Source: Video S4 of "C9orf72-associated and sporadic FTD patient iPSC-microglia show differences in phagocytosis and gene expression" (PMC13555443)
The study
The authors make microglia (iMG) from induced pluripotent stem cells of healthy donors, sporadic behavioural variant frontotemporal dementia patients and patients carrying the C9orf72 repeat expansion, and compare their pathology, phagocytosis, lysosomal pathways and gene expression.

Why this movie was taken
It is one of 16 phagocytosis assay movies, covering donor lines with and without prior serum starvation. If it is Video S4, it shows healthy control line Con_2 after 24 h without serum; a neighbouring video (another control line or condition) cannot be excluded. Zymosan-coupled pHrodo particles were added in serum-free medium. Grey is brightfield; red/orange is the pH-sensitive particle dye, which reports particles in acidic surroundings. Single panel, IncuCyte S3, 20x objective, one image every 30 min, clock from 0 to 7 h. Scale bar 200 µm; field 0.53 x 0.40 mm.

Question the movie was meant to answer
Do these microglia take up the particles, over what time, and does the cells' appearance change?

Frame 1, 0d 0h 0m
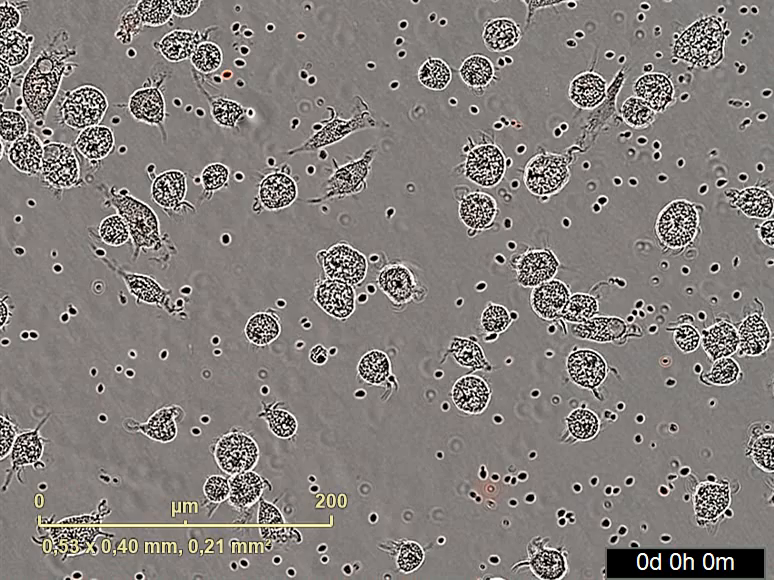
These are human microglia made from stem cells, the brain's resident phagocytes, meeting zymosan, which is yeast cell wall rich in β-glucan. In macrophages and microglia, receptors such as Dectin-1, helped by TLR2, bind this wall. Actin then pushes membrane around the particle, and the sealed phagosome is acidified by the V-ATPase proton pump as it fuses with endosomes and lysosomes. Because pHrodo brightens as pH falls, the assay reports capture plus acidification, so a bound or freshly engulfed particle can still be dark. Lysosomal handling is of interest here because it is implicated in frontotemporal dementia.

At the start, the meal is only beginning to reach the cells, and there is no clear sign of acidification. Roughly 190 loose zymosan particles, about 5 µm across, lie sparsely between the cells, and a few blurred ones are probably still sinking. Some already touch cell margins or fine processes. The few faint pHrodo spots sit mostly among loose particles or debris, so they are probably background.

Most microglia are rounded, about 20-30 µm wide and densely granular, many with short spikes or ruffles that could catch particles; a minority are elongated and spread. Two spread cells contain a large clear vacuole. The rounding may reflect serum withdrawal, weak adhesion or recent handling, which one frame cannot separate.

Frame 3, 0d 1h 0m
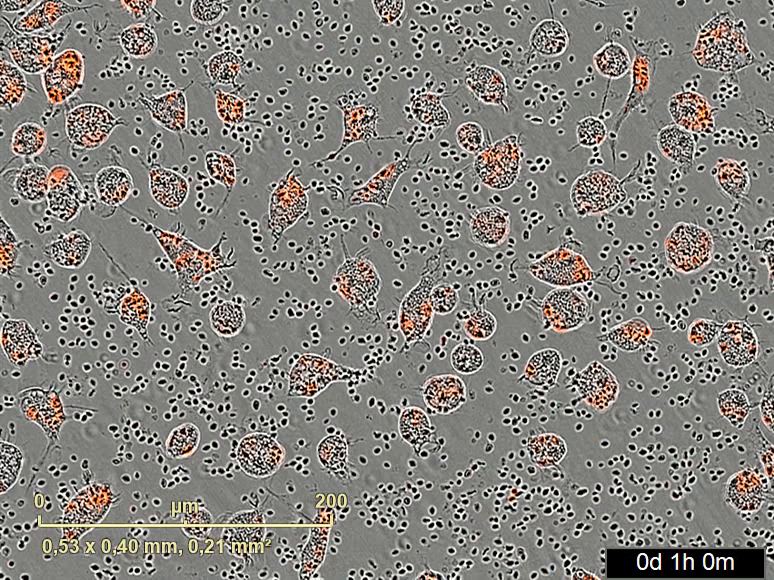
The microglia are now engulfing zymosan and acidifying it. pHrodo spots appear inside just over half of the cells by 30 min, and by 1 h about nine in ten carry signal, often in several patches. Nearly all loose particles stay dark, so the dye is reporting acid compartments, not just contact. Binding, closure and the first proton pumping therefore fit within about half an hour of the first image, in line with other macrophages, where phagosomes acidify within minutes to tens of minutes. Signal keeps rising as more particles are taken up, earlier phagosomes acidify further, or both.

Uptake is uneven: some slender, spread cells are packed with signal while several round neighbours remain almost dark. One round cell has a smooth, evenly labelled cap, possibly a large acidic vacuole.

More cells are now tapered or polarised, with long thin processes, which suggests renewed adhesion and actin-driven searching. Supply is still outrunning uptake: loose particles have multiplied from roughly 190 to more than 800 as zymosan settles onto the cells, so some of the early rise simply follows the arrival of prey.

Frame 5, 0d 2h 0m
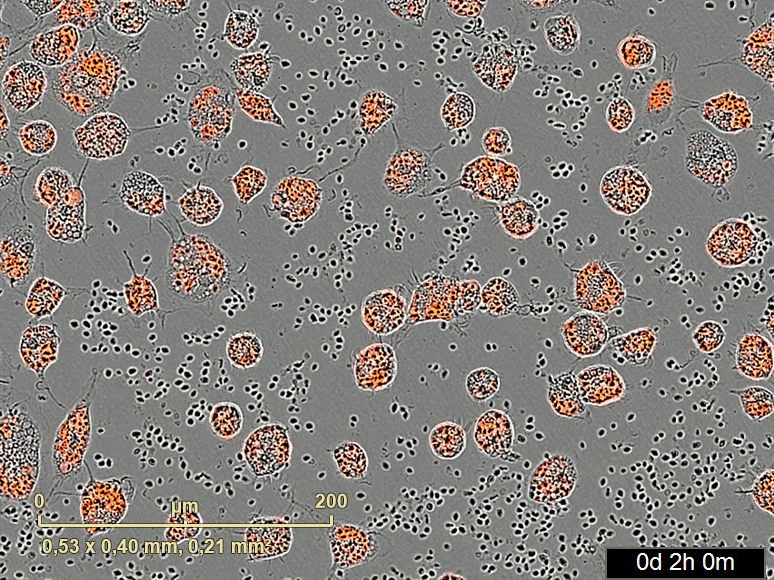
The microglia are now clearing their surroundings and loading most of their volume with acidified cargo. Wide bare lanes have opened between the cells since 1 h, while loose zymosan persists in patches with few cells and still stays dark. Uptake probably explains most of this depletion, although cells may also sweep particles into clumps.

Inside the cells, pHrodo signal has spread from separate patches to much of the cell body. Several round cells that were nearly dark have lit up, so much of the earlier unevenness was delay rather than inability. One broad, flattened, vesicle-rich cell remains almost unlabelled, from low uptake or weak acidification.

Many tapered cells have shortened into rounded or broad bodies with short spikes, so the polarised searching shape I noted was largely transient. Heavy feeding may divert actin and membrane from long processes into phagosomes; in macrophages, endosomal membrane delivered to the surface helps meet that demand.

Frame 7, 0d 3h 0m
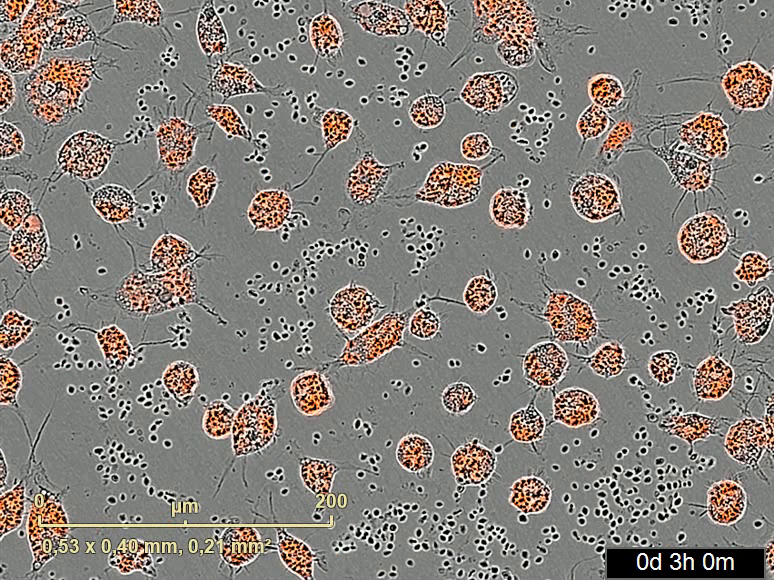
The microglia are still feeding and now moving between patches of food, while acidification in already loaded cells rises only modestly. Loose zymosan has thinned further, leaving wider bare lanes, and the remaining particles stay dark. The slower rise could reflect scarcer prey within reach, limited phagosome capacity or phagosomes already near their final pH; total signal cannot separate these.

The flat, vesicle-rich cell that was almost unlabelled contracts, sends out long spikes and moves against a neighbour. By 2 h 30 min it has gained pHrodo signal at one end, and its opposite end remains pale and vesicular at 3 h. It was therefore late rather than unable to acidify cargo.

Many well-loaded cells now carry radial spikes or long thin processes, others staying round. This weakens my suggestion that feeding uses up the actin and membrane needed for processes: these cells can do both, probably probing with actin-rich protrusions for particles and neighbours.

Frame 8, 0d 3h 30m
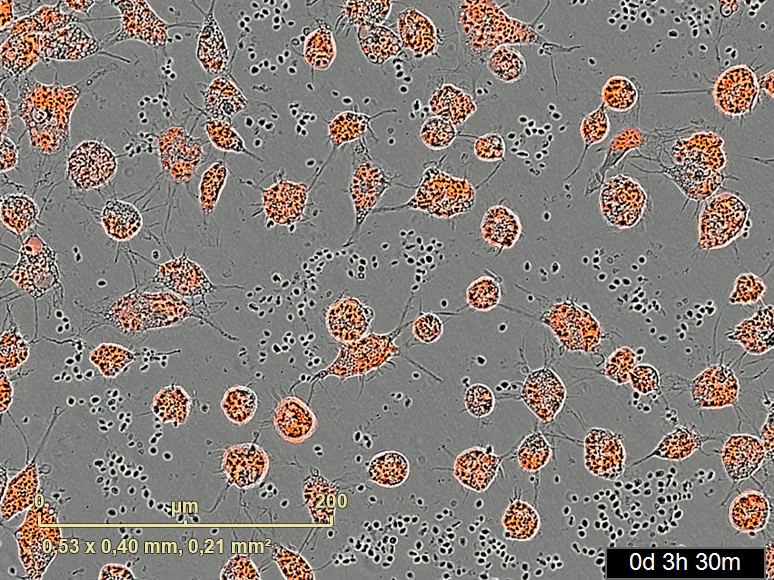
The microglia are now limited mainly by reach: they keep moving and probing, but zymosan they do not touch stays where it is. The central patch keeps nearly the same particle arrangement and stays dark. This supports uptake, rather than drift or spontaneous loss, as the main cause of clearance elsewhere.

Near that patch, a broad cell tapers and sends a long process to its edge. Another cell bends around its round neighbour and extends a forked process, with particles beside its tip and base. Such processes could bring cargo toward the body, but half-hour sampling does not show transport. Two touching cells also separate, and few of the particles that bordered them remain, probably eaten or displaced.

The round neighbour gains pHrodo signal, while many other loaded cells change little. Its phagosomes are probably still acidifying, since new capture is not evident there. Spiked, tapered and round cells still coexist, so feeding has not imposed one shape.

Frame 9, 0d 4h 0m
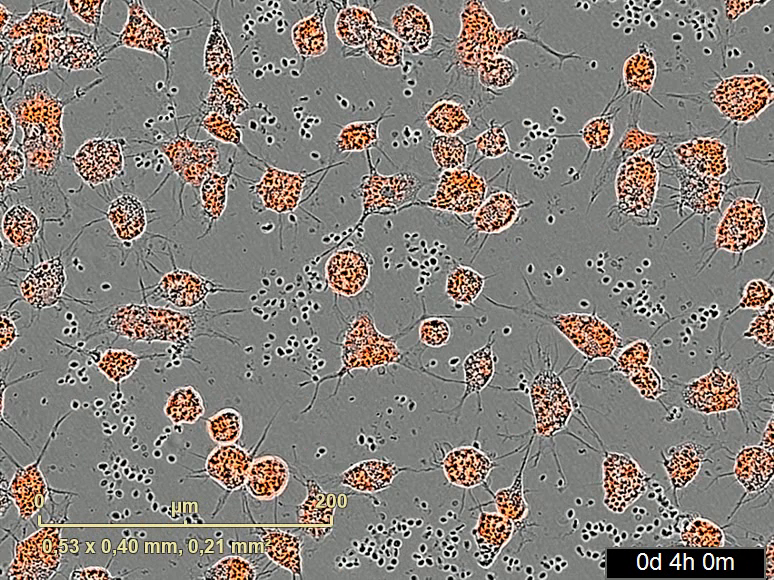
The microglia are now regrouping around the remaining food, and pHrodo signal in already loaded cells changes little. The round cell lets go of the spread cell that bent around it and moves about 30 µm into the bridge between two zymosan patches. Most of the bridging particles are gone from where it now sits, through uptake, displacement or because they are hidden beneath it.

Beside it, the broad cell's long process now runs farther along the patch edge, and a short row of dark particles lies about 20 µm closer to that cell body. The process may have pulled them, or the arriving cell pushed them; one interval cannot tell. Untouched particles nearby keep their arrangement, so force from cells, not drift, is the likelier cause.

A small, weakly labelled round cell becomes tapered and extends processes, so rounding is reversible here. Elsewhere, three round, loaded cells gather in contact; chance encounter, adhesion or attraction could explain this.

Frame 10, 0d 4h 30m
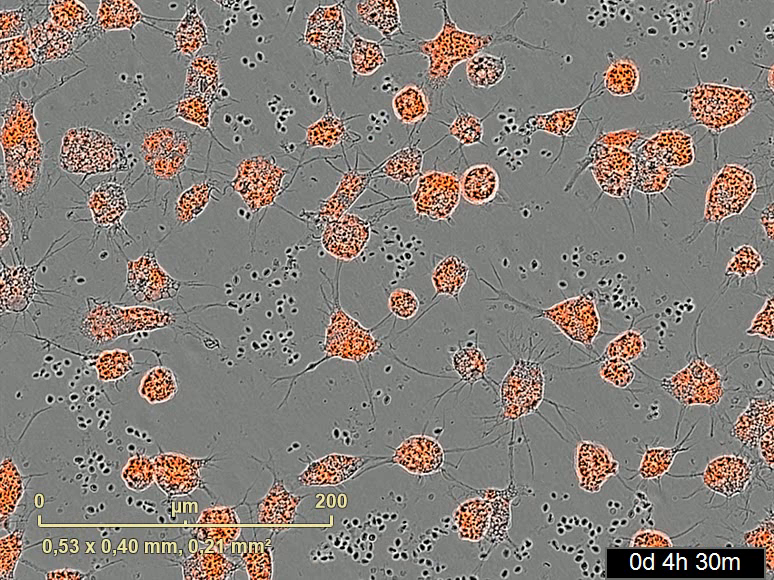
The microglia keep remodelling their contacts while most of their acidified cargo changes little; pHrodo looks fuller across the field, but this image is in softer focus, so that is not clear evidence of new acidification. Measured against untouched zymosan, the round cell that entered the bridge backs out by about 25 µm and settles against the broad, now tapered cell. The spot it leaves is bare, so the missing particles were not simply hidden beneath it; they were eaten or displaced. The short row of particles beside the broad cell's process has also largely gone from view, probably eaten or covered by the two cells.

A thin strand now links the departing round cell to the triangular cell below. It could be a new probing process or a tether stretched from an earlier contact.

The group of three round cells has broken up, with two probably still paired, which argues against stable adhesion. The small cell that had tapered is round and spiky again, so shape switches both ways within half an hour. An elongated cell's process reaches the central patch, but its particles stay dark and nearly unmoved: contact alone has not yet led to acidified uptake.

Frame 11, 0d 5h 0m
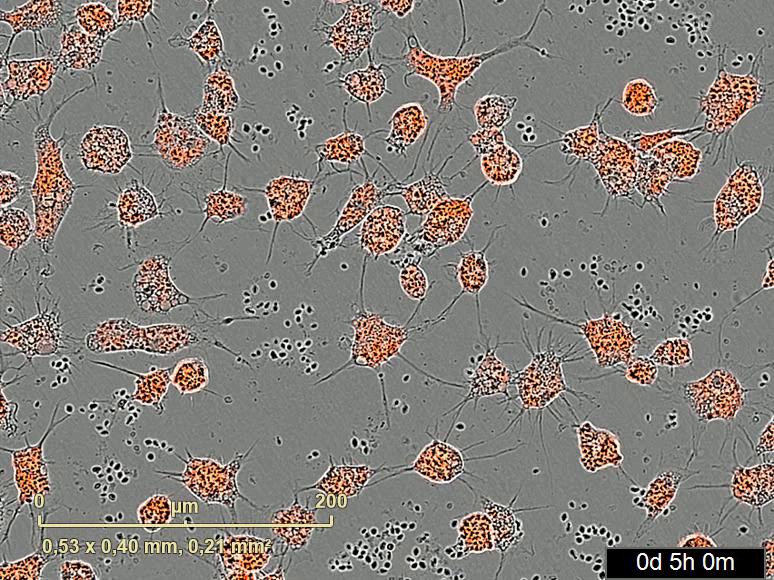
The microglia are now finishing off food patches by converging on them. Measured against untouched zymosan, three cells close in on a patch of roughly 20 particles. The round cell that had backed out of the bridge returns about 17 µm, a loaded cell comes from the opposite side, and a small round cell enters from below. Almost no free particles remain, and ruffled, weakly labelled edges fill the space where the cells meet. Actin is probably wrapping cargo there that has not yet acidified, although some particles may only be covered. Attraction to the zymosan or to feeding neighbours could explain the convergence, as could chance.

The central patch is being cut back from its edges. It loses about a third of its particles, including the last of the bridge, and the tapered cell's process beside that gap ends in a ruffled tip holding dark clumps, probably freshly caught prey. The core of the patch stays dark and in place, again arguing for cell-driven clearance. A second patch shrinks to about five particles as round cells gather beside it.

The strand to the triangular cell persists and stays straight as its round partner moves, favouring a tether over a brief probe. Overall pHrodo signal shows no clear rise, as expected if these newest meals are not yet acidified or add little to the cargo already held.

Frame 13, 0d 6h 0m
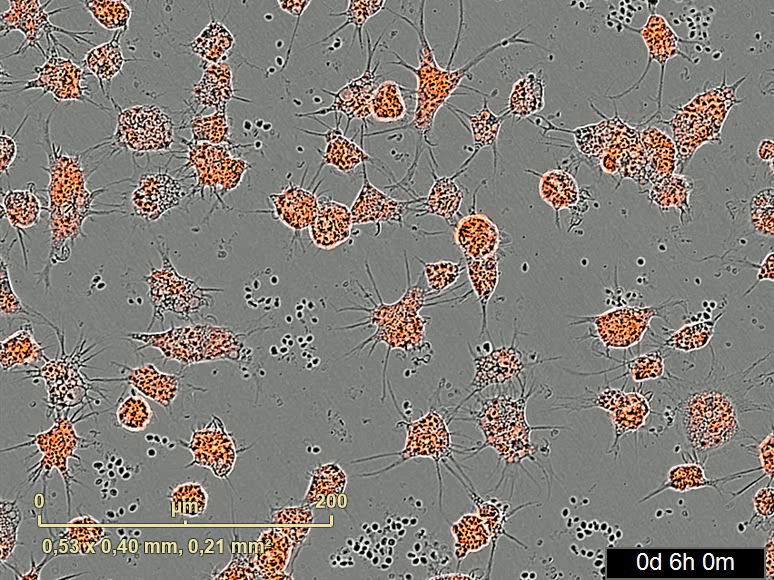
The microglia are now clearing patches by walking into them, and vacated ground confirms that zymosan has been removed. The three cells that converged at 5 h have dispersed, and the space between them is bare. That settles the doubt I left: the particles were not merely covered, so they were eaten or carried off. Likewise, one cell moves over a group of about four particles by 5 h 30 min, then shifts off, leaving none.

A loaded cell advances into the patch above it, which shrinks to scattered particles, some beneath its fine forward processes and others along a neighbour's edge. A round, bright cell near an upper patch sends out processes, tapers and travels about 40 µm into it. Full phagosomes evidently do not stop migration or renewed hunting; chemical cues may guide this, but chance encounter remains possible.

The strand to the triangular cell is no longer visible, so it was temporary. The core of the central patch stays dark and in place; only its outlying particles shift or disappear, where the elongated cell's body has reached the margin. Overall pHrodo signal changes little.

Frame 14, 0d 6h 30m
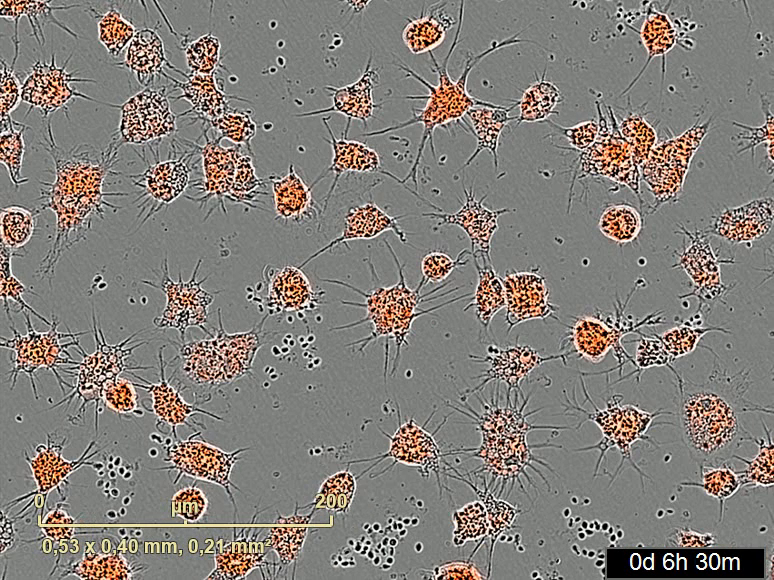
The microglia keep foraging: a loaded round cell has entered the remaining core of the central zymosan patch, which neighbours had so far cut back only at its edges. It probably came from the pair of round cells about 50 µm away, and may be the same cell that visited the bridge at 4 h. A long, straight process now runs toward it from the triangular cell that stood beside that pair, perhaps a tether stretched as they separated. This is not the triangular cell of the earlier strand; it is probably the broad cell that had tapered. Particles at the patch margins remain dark and in place; those under the round cell may be eaten or simply covered.

Elsewhere, the loaded cell that had advanced into its own patch rounds up and shifts about 20 µm sideways, but keeps branched processes among its particles. The particles also move, by roughly 14 µm, while free zymosan nearby has not moved, so force from cells shifted them. They end no nearer the cell body than before. The processes therefore hold prey and carry it along as the cell moves, rather than clearly reeling it in, though a neighbour could have pushed it.

Patches without cells stay intact, and overall pHrodo signal hardly changes, so speed and shape still vary independently of load.

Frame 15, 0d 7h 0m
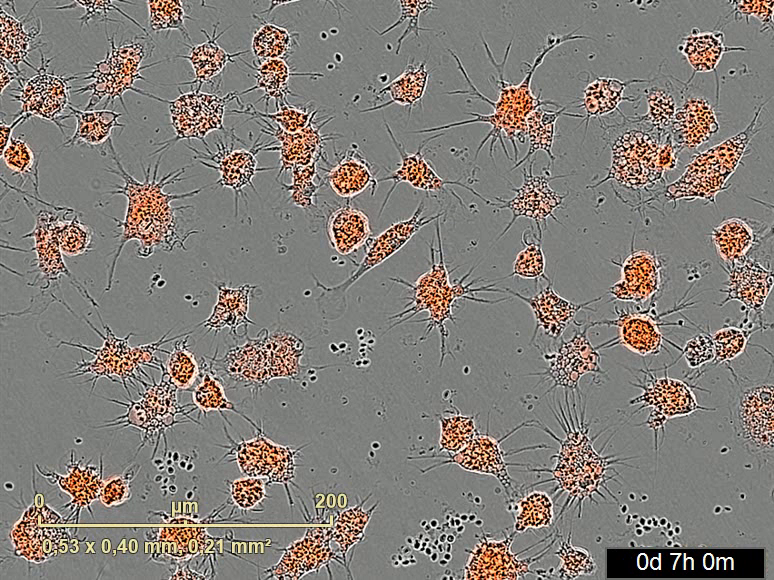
The microglia are still foraging at the last time point, and the central patch now shows what a visit does. The loaded round cell that had entered it backs out by about 40 µm, measured against untouched zymosan, and leaves mostly bare ground. The particles beneath it were therefore eaten or carried away rather than just covered, while many beyond its reach stay dark and in place.

The triangular cell that had extended a process toward it stretches into a spindle and shifts about 30 µm along the line of that process, which now ends in a thin, spread fan on the vacated ground. The process probably held the substrate and guided traction, so my reading of it as a passive tether now looks less likely; this cell may also have taken some of the missing particles.

Nearby, the cluster of loaded cells loosens. One member becomes round and crowded with clear vesicles, and several spiky cells elsewhere hold large pale vacuoles, possibly swollen endosomes, macropinosomes or phagolysosomes.

Overall pHrodo signal changes little. Over 7 h, acidified uptake appeared within 30 min, rose steeply until about 2 h, then nearly levelled off, although motility, shape changes and local clearance continued.

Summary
These stem-cell-derived human microglia find zymosan, engulf it and acidify it. Dectin-1 and TLR2 binding, actin-driven engulfment and V-ATPase pumping are known from other phagocytes and were not tested here. At 0 h most cells were rounded, without clear cell-associated pHrodo signal, and most particles had yet to settle. By 30 min just over half of the cells held acidified cargo, and by 1 h about nine in ten. Signal rose steeply until about 2 h, spread through the cell bodies and nearly levelled off by about 3 h; brighter moments at 3 h 30 min and 4 h 30 min coincide with softer focus. Initially dark cells often lit up later, so much of the unevenness was delay.

Local clearance outlasted this rise. Loose particles fell from about 830 in the field at 1 h to 340 at 3 h and 60 at 7 h, as loaded cells kept moving, probing and entering patches, often leaving bare ground. Unvisited particles stayed dark and mostly in place. Later uptake is probably limited partly by reach. Lack of prey alone cannot explain the plateau, because some 280 further particles disappeared during it. Phagosomes at their final pH, fading or degraded dye, a display that saturates, or particles carried out of view are all possible.

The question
The movie answers uptake and timing clearly, and the cause of the shape change only partly. Yes, the microglia take up zymosan: signal is absent from cells at 0 h, present in just over half by 30 min and strong in most by 2-3 h, while free particles stay dark and thin steadily after 1 h. Half-hour sampling cannot time single engulfments or separate capture from acidification.

Appearance also changes: mostly round cells at 0 h become a mixture at 3-4 h, and many bear long radial spikes by 6-7 h. The authors describe the same order, signal first and then more and longer processes, in all their lines. Without particle-free cells, feeding cannot be separated from serum withdrawal or renewed adhesion. Line and treatment remain uncertain, and this movie alone cannot compare donors.

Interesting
1. Microglia processes move prey before it is eaten. At 4 h a row of particles lay about 20 µm nearer a cell, and at 6 h 30 min a cluster shifted about 14 µm with a moving cell, without ending nearer its body, while free zymosan nearby stayed put. Force from cells is likely; reeling-in is a guess, because neighbours could have pushed. Macrophage filopodia are known to hold surface-bound bacteria until a lamellipodium pushes beneath them (PMC3791455). Imaging every few seconds with an actin label, with and without myosin II or Arp2/3 inhibition, would show whether retraction pulls particles.

2. The population becomes spinier late, while individual cells switch between round and tapered within half an hour. In two denser sibling movies of the study, where loose particles were nearly gone by 3 h, processes lengthened around 3-4 h but were mostly short again by 7 h. Running out of prey is therefore unlikely to be enough to keep processes long, though cell density and line also differ. Particle-free wells, inert beads and a Dectin-1 block, at matched density and with automated shape scoring, would separate β-glucan signalling, adhesion and prey supply.

3. Several cells at 7 h contain large, pale vacuoles, some apparently faintly pHrodo-tinted. They could be macropinosomes, merged phagolysosomes or swollen lysosomes under load, possibly relevant to lysosomal disease. Confidence is low, since two vacuolated cells existed at 0 h and overlying signal can mislead. Confocal imaging with LAMP1, fluid-phase dextran and a ratiometric pH probe would identify them.

